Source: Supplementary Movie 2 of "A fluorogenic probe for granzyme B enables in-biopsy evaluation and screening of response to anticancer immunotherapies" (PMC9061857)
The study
The authors design peptide probes that become fluorescent when cut by active granzyme B, a protease that CD8+ T cells store in an inactive form, and test them with recombinant enzyme, in co-cultures and in tumour samples.

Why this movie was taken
To film one probe, H5, live during antigen-specific T cell encounters. Mouse OT-I CD8+ T cells, whose receptor recognises the SIINFEKL peptide of ovalbumin, are cultured with EL4 cancer cells loaded with that peptide. Red: T cells labelled with Cell Tracker Orange (CMTMR on the title card). Green: H5 (10 µM), reporting granzyme B activity. Grey: brightfield; EL4 cells have no colour label of their own. Widefield time-lapse, single panel, opening with a title card. A white circle is drawn on some frames; its meaning is not stated. A small clock is at lower right (about 23 min in the last frame); the frame interval is not stated. Scale bar 5 µm.

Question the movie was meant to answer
Does the H5 signal change while T cells and cancer cells are together, and if so, when and in which cells?

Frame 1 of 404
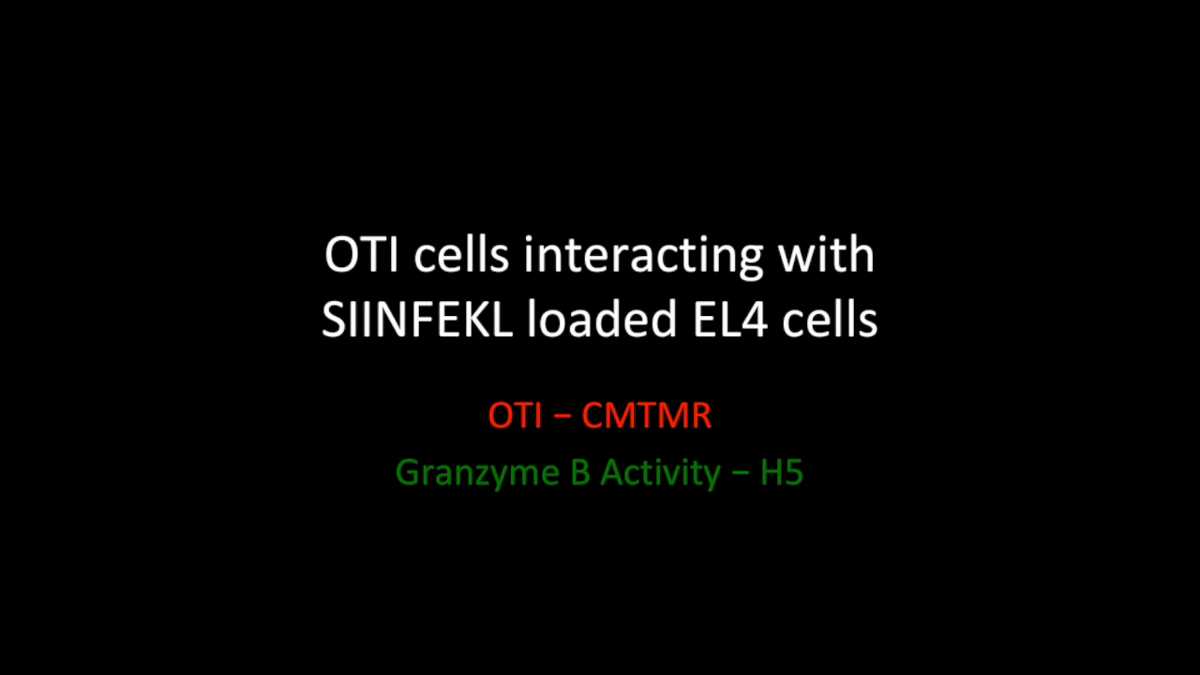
The system is a killing encounter between OT-I CD8+ T cells and EL4 lymphoma cells that present SIINFEKL on the MHC class I molecule H-2Kb. From other work, a T cell whose receptor binds this complex stops crawling, builds an immune synapse and swings its centrosome and lytic granules toward the target. Those granules hold perforin and granzyme B; low pH and the proteoglycan serglycin keep the protease largely restrained. After release into the cleft, perforin lets granzyme B into the target's cytosol, where near-neutral pH favours its activity and it cleaves caspases and Bid, driving apoptosis.

H5 fluoresces once active granzyme B cuts it, so its signal should report working enzyme rather than stored protein. CMTMR identifies the T cells, while the EL4 cells must be recognised by brightfield and their lack of label. The test is whether H5 brightens after contact, and whether it does so in the target, the T cell or both; uptake of probe, cleavage by other proteases or leaky dying membranes could also add signal.

No cells are visible yet: this frame is only the title card naming the pairing and the two reporters, so contact state and baseline H5 signal remain unknown.

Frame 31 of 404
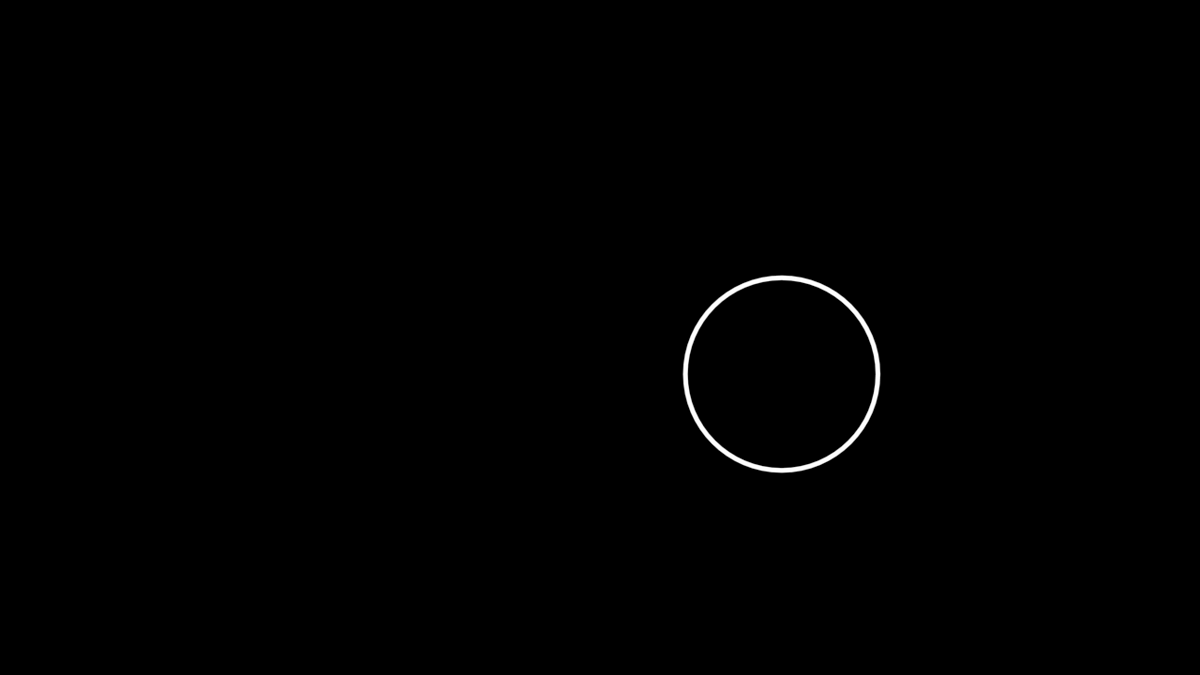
The T cells and EL4 cells still cannot be read. The title card has given way to an empty field with only a drawn circle, and neither brightfield cell outlines, CMTMR-labelled OT-I cells nor H5 signal can be seen, even when the frame is brightened. Because brightfield is missing too, this is most likely a transition into the recording, so the darkness cannot count as a low H5 baseline or as evidence that granzyme B is inactive.

The circle probably marks where an encounter will be followed, though its meaning is not stated. Once cells appear there, the useful starting points are whether an OT-I cell already touches an unlabelled EL4 cell, and whether either already carries H5 signal. A pair already in contact would hide the true start of synapse formation, so any later delay before H5 brightens could not be timed from first touch.

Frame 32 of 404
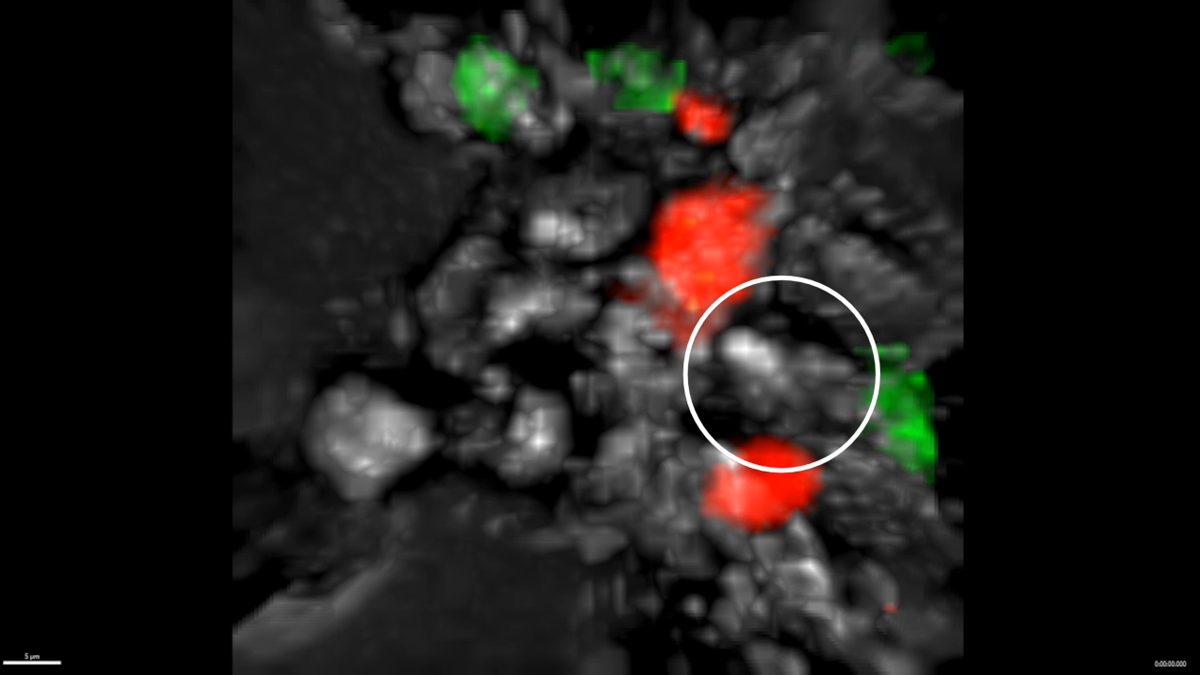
The co-culture is already under way when the clock reads zero: OT-I cells lie packed among unlabelled, presumably EL4, cells, and some cells already carry H5 signal. Two CMTMR-labelled T cells, each roughly 10 µm across, flank an unlabelled cell inside the circle. The upper one sends a fainter extension down toward it, which could be a probing protrusion or a trailing uropod; a single time point cannot tell. The circled cell shows no H5 signal, so it gives a low baseline for what follows.

H5 is bright instead in a few CMTMR-negative cells, one of them beside a small labelled T cell or fragment and another at the circle's edge. These may be targets that received granzyme B before filming, but dying cells that trapped probe would look similar. The T cells carry little H5, apart from small orange-tinted spots in the upper one, which fits granzyme B held mostly inactive in granules, though strong CMTMR could mask weak signal.

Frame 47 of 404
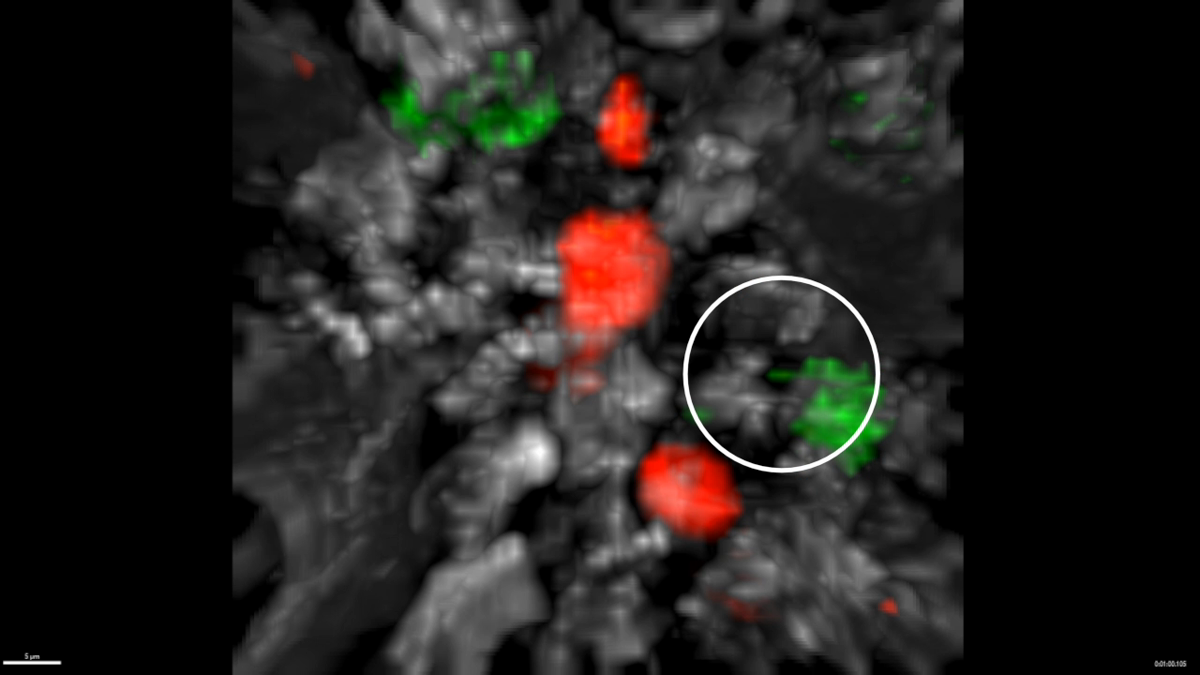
Over this first minute neither OT-I cell has begun a new attack that shows. The labelled T cells and the H5-positive cells all moved the same way by roughly 6 to 8 µm, largely keeping their spacing, so this is mostly drift or a turned viewpoint rather than crawling.

That shift carried the already bright, CMTMR-negative cell from the circle's edge into the circle, so H5 there is not fresh granzyme B activity. The circle does not track the unlabelled cell I used as a baseline earlier, and that cell can no longer be followed with confidence.

The upper T cell keeps its faint trailing extension, now ending in two patches, which fits a uropod or membrane held on a neighbour. Neither large T cell clearly gains H5. H5 in the targets looks patchier, and one peripheral cell is reduced to scattered spots, perhaps from probe in compartments, blebbing, or a changed view through the cell.

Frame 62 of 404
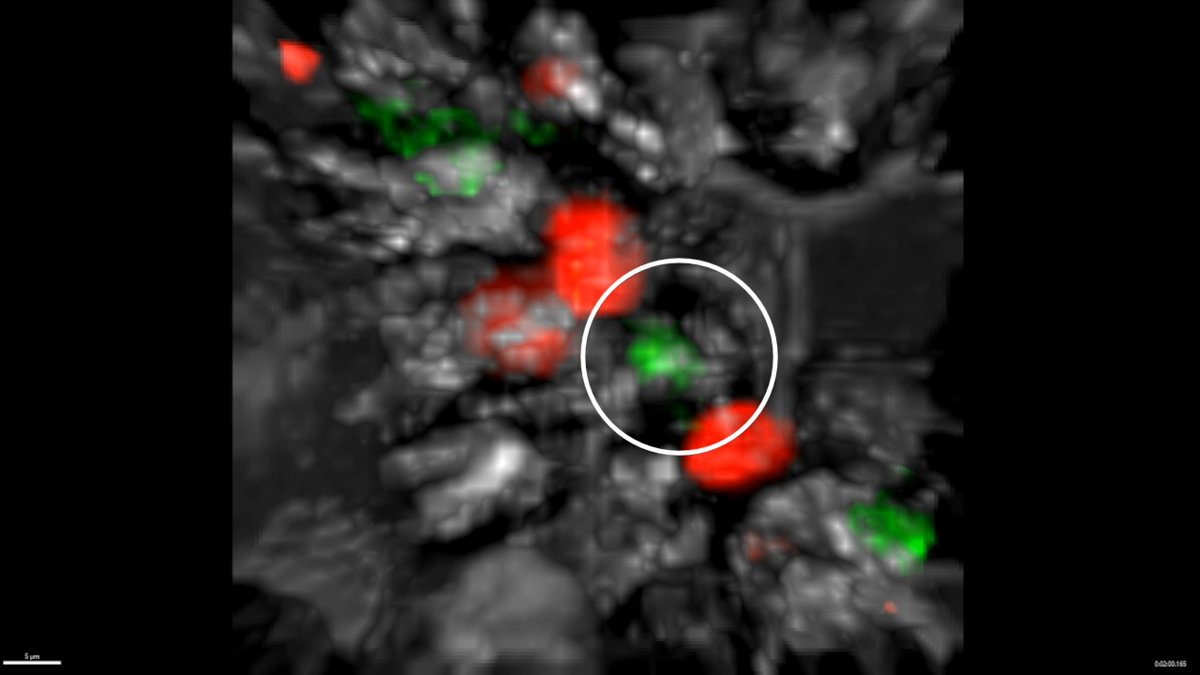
The cell lying between the two large OT-I cells now appears to contain active granzyme B. Within one minute, a roughly 6 µm H5 patch has appeared in this CMTMR-negative, presumably EL4, cell, where at most a faint spot lay near the lower T cell. Weaker H5 specks trail toward that T cell's facing edge, hinting that it delivered the protease, but the upper T cell is also close and no synapse is resolved. In other work, granzyme B substrates are cut in targets within minutes of perforin release, so the speed is plausible.

The whole field shifted and seems partly rotated, so an already H5-positive cell could instead have come into view. The earlier bright neighbour may be the H5-positive cell now farther out, though that match is uncertain. I was too quick to say the circle lost the baseline cell: it has moved onto this one, perhaps the same cell.

The upper T cell's faint extension has become a broad, dim labelled body, probably a second T cell partly covered by neighbours. Neither large T cell gains clear H5.

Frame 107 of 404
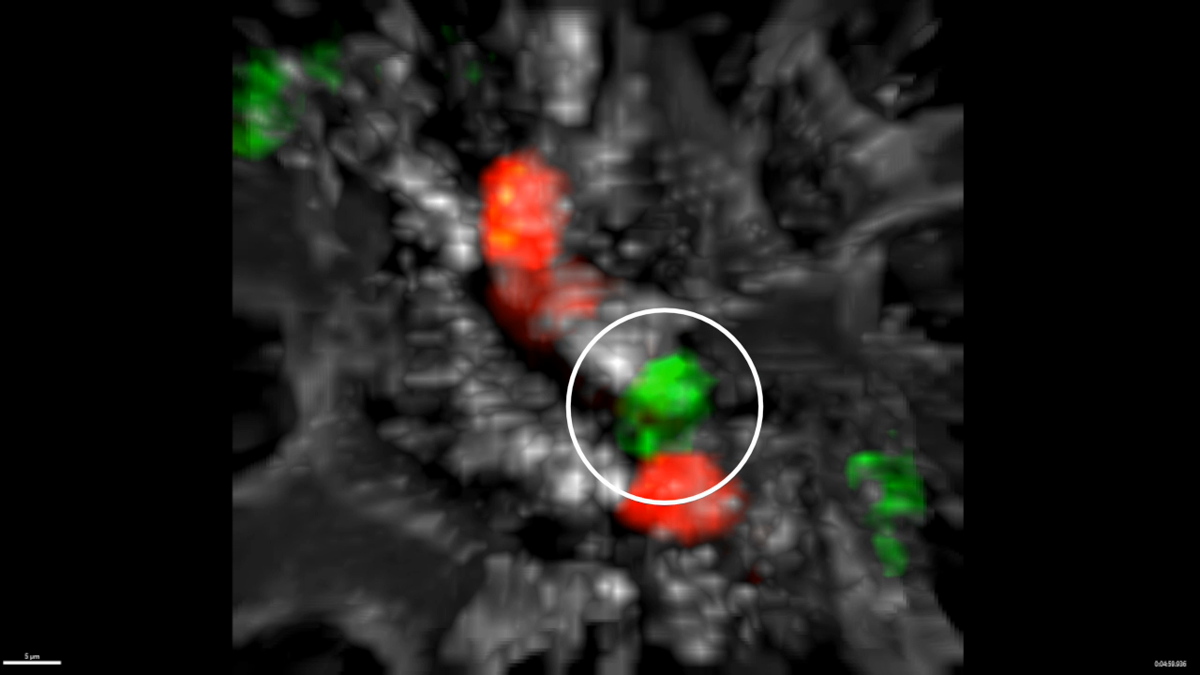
The circled cell now carries strong H5 signal throughout, as expected if granzyme B delivered by the lower OT-I cell is working in its cytosol. My earlier onset call was premature: the patch seen at 2 min fell to a few specks at 3 min, some against this T cell's edge. H5 then spread as a dim, mottled body at 4 min and became a bright mass, roughly 8–9 µm across and abutting the T cell, by 5 min, a gain of about twelvefold in two minutes. Because each active protease molecule can cut many probes, signal should accumulate quickly.

The lower T cell is now the likelier attacker, since the large upper one lies about twice as far from the target as before. Peripheral H5-positive cells do not brighten comparably, arguing against a general gain in signal, though the shifting, turning view could still exaggerate the rise. The target shows no CMTMR of its own and no clear blebbing, so death is not established. Orange-tinted spots in the upper T cell are also brighter and cover more area than before; they may be granule-associated activity, engulfed probe or overlap with another cell.

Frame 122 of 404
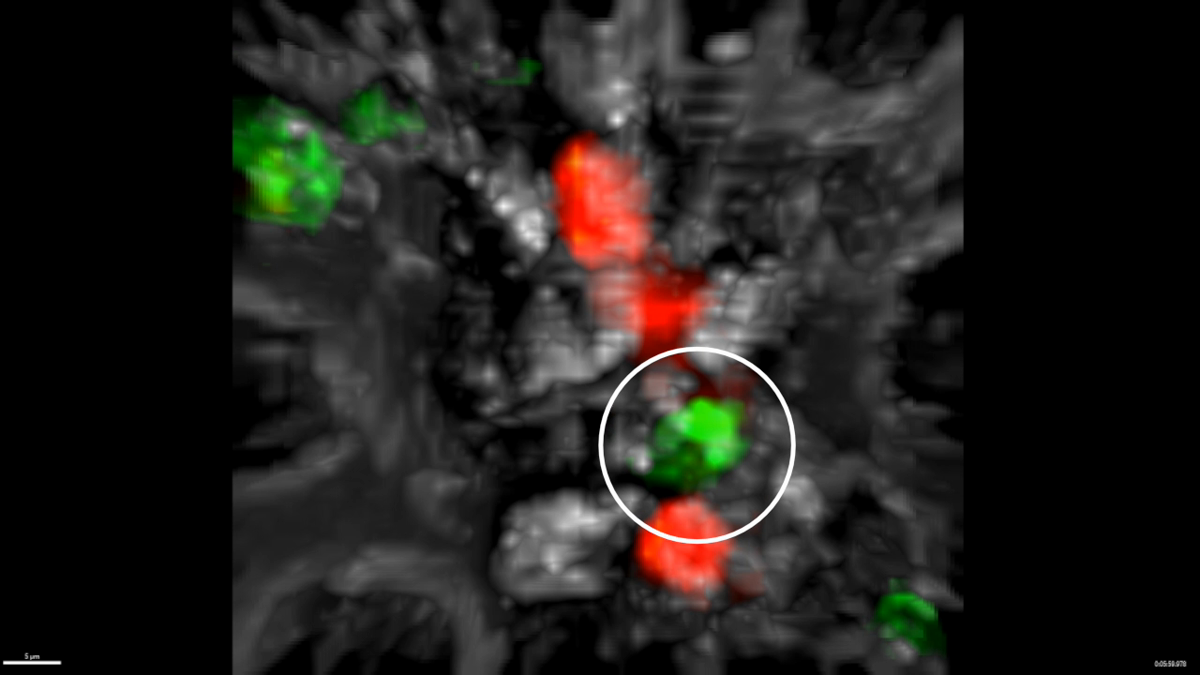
The circled target holds its H5 signal over this minute rather than gaining much more, so the steep rise has eased. Granzyme B delivery may have slowed, or the local probe may be largely cut; cleaved probe that stays in the cell would keep it bright even if the protease stopped working. The target remains about 8 µm across without clear blebbing, so active granzyme B has not yet produced visible collapse.

The lower OT-I cell has gone from broad and flattened against the target to rounder, with a narrow dark gap between them. This could be the start of release, though the turning view could also open a gap.

The dim middle T cell is now more exposed and sends a thin CMTMR-labelled process to the target's opposite side, where H5 is brightest. I favoured the lower cell too strongly by considering only the large upper one as its rival: this middle cell is also a candidate attacker. The fuller H5 signal in the peripheral cell nearest the upper T cell probably reflects its shift into view.

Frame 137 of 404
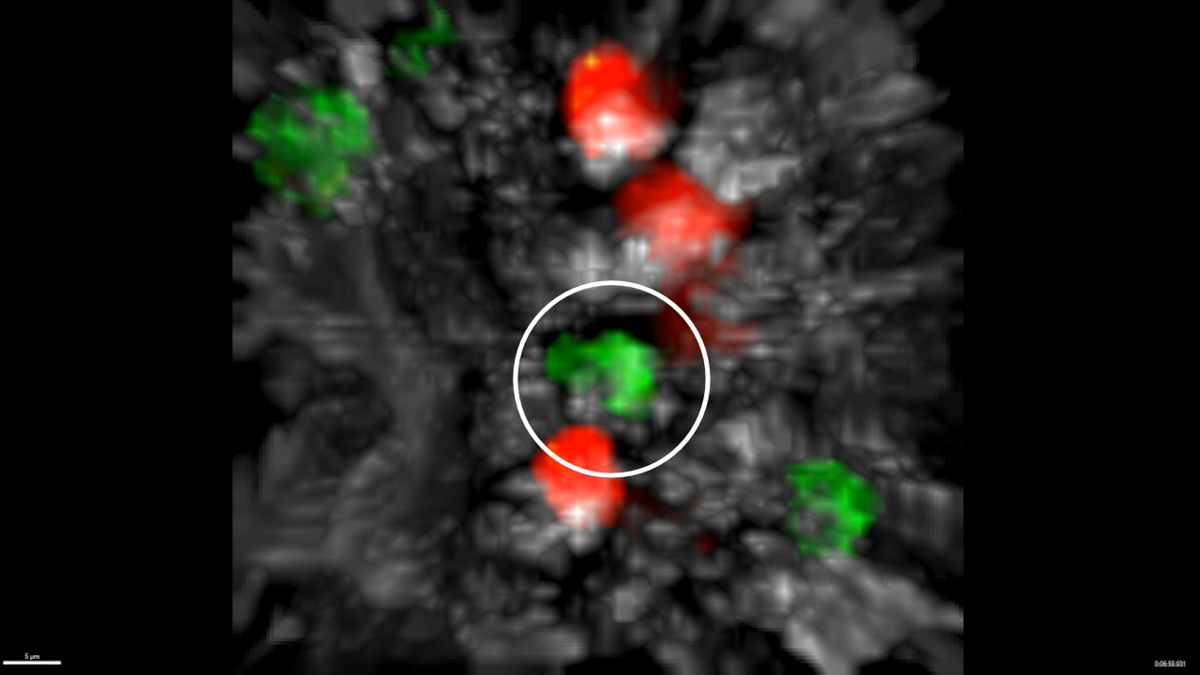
The circled target is no longer a compact mass of H5 signal. By about 7 min it forms an uneven arch with a dimmer side lobe, and the side toward the lower OT-I cell holds grainy, H5-poor material. Granzyme B-triggered caspases may be starting to deform the target, as in early blebbing elsewhere, or cleaved probe may be excluded from organelles; the turning view could also reshape it. H5 stays bright but does not rise further, so there is no sign of wholesale probe leakage.

The lower T cell's centre is still about 9–10 µm from the H5 mass, so the wider gap reflects H5 redistribution more than retreat. That weakens my suggestion of release. Its thin, dim CMTMR trail on the side away from the target could be a uropod or membrane tether.

The middle T cell now has a distinct body, and its dim process still reaches the target's flank, leaving both candidate attackers open. Neither gains clear H5. The upper T cell carries one small mixed-signal spot whose H5 component is nearly as bright as the target's, so it may hold a little active protease or engulfed probe, though overlap with another cell is not excluded.

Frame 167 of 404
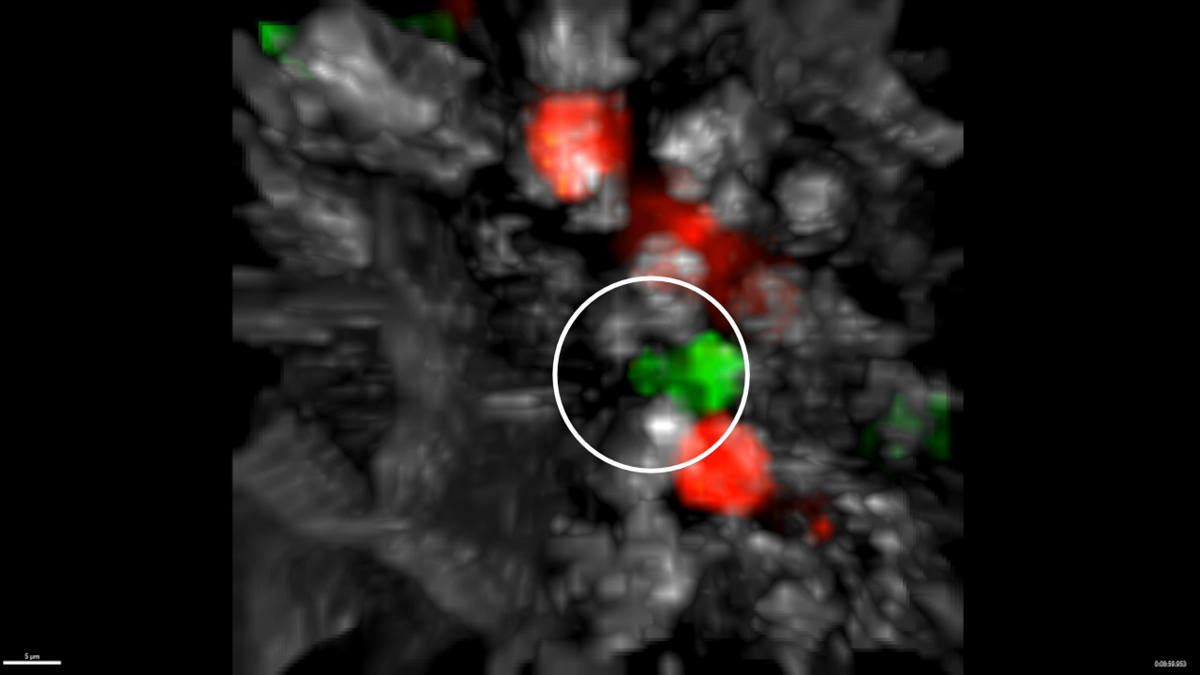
The circled target still holds its cleaved H5 and may now be blebbing. At 8 min it is a more compact mass with a faint ragged fringe, and by 9 min it is a bright body about 7 µm across joined to a dimmer, rounded lobe of roughly 3–4 µm. In other cells, caspases cut and activate ROCK1, and the resulting actomyosin contraction drives out such lobes (PMC8087448), which would carry cleaved probe with them. In HeLa cells attacked by NK cells, caspase-3 activity followed granzyme B activity by about 6 min (PMC6092488), so the timing is plausible. The lobe was weak at 8 min, so a changing bleb or the turning view could each explain it. H5 has not leaked away wholesale, but that alone does not show an intact membrane: in the companion movie an H5-positive cell still carries probe after taking up a dead-cell dye.

The lower OT-I cell touches the H5-bright body again, its centre now about 8 µm away. This further weakens my suggestion of release. Its thin trail persists and ends in a small CMTMR-labelled bead, as a uropod tether might. The middle T cell looks more elongated and still reaches near the target's opposite side, so the attacker remains undecided. Peripheral H5-positive cells are cut off at the volume's edge, so their dimming means little.

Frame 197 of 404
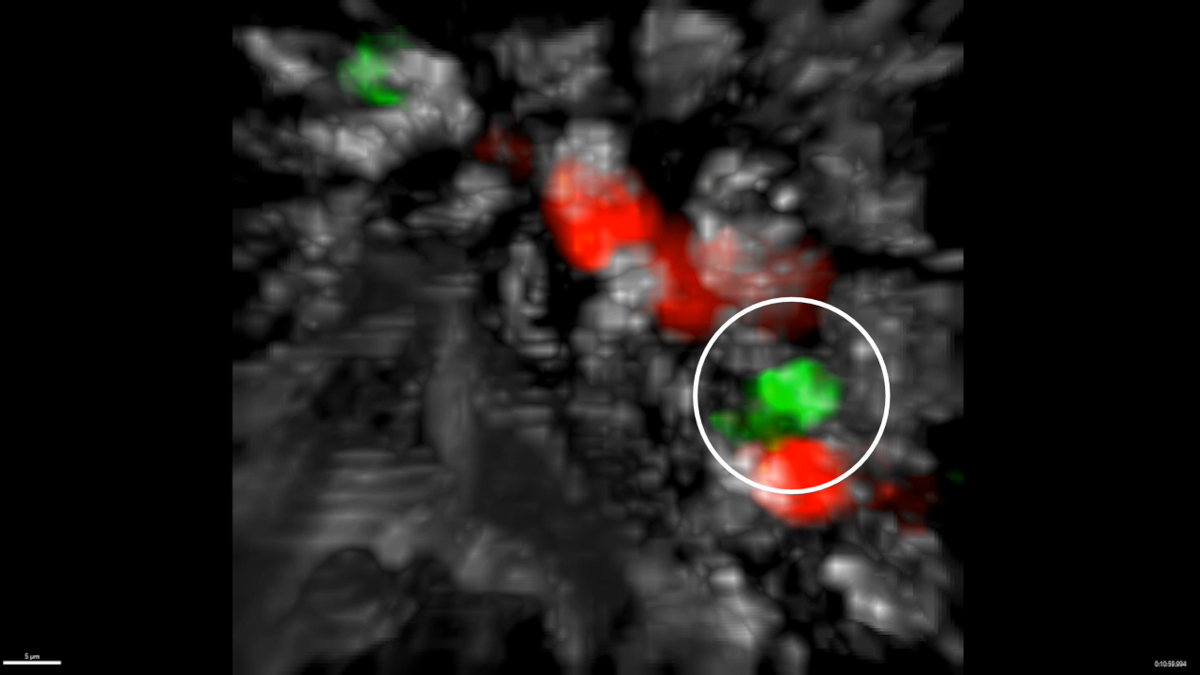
The circled target's side lobe keeps changing shape while its main body holds cleaved H5, which fits continuing blebbing, though the turning view remains an alternative. The lobe narrows at 10 min, joined to the body by a faint neck. By 11 min it is a dim, grainy, irregular shelf between the body and the lower OT-I cell. A bleb being drawn back by recovering cortical actomyosin, or breaking up, could look like this. The body stays bright and about 7 µm across, so granzyme B has not yet led to wholesale probe loss.

The lower T cell stays paired with its target, their centres about 8 µm apart. A narrow gap appears at 10 min and closes by 11 min, so I was wrong to treat small gaps as a sign of release. The mixed signal at their border is probably overlap, not granzyme B activity inside the T cell.

The middle T cell broadens toward the target without clearly touching it. Peripheral H5-positive cells enter or leave view with the shifting field, so they show no new killing.

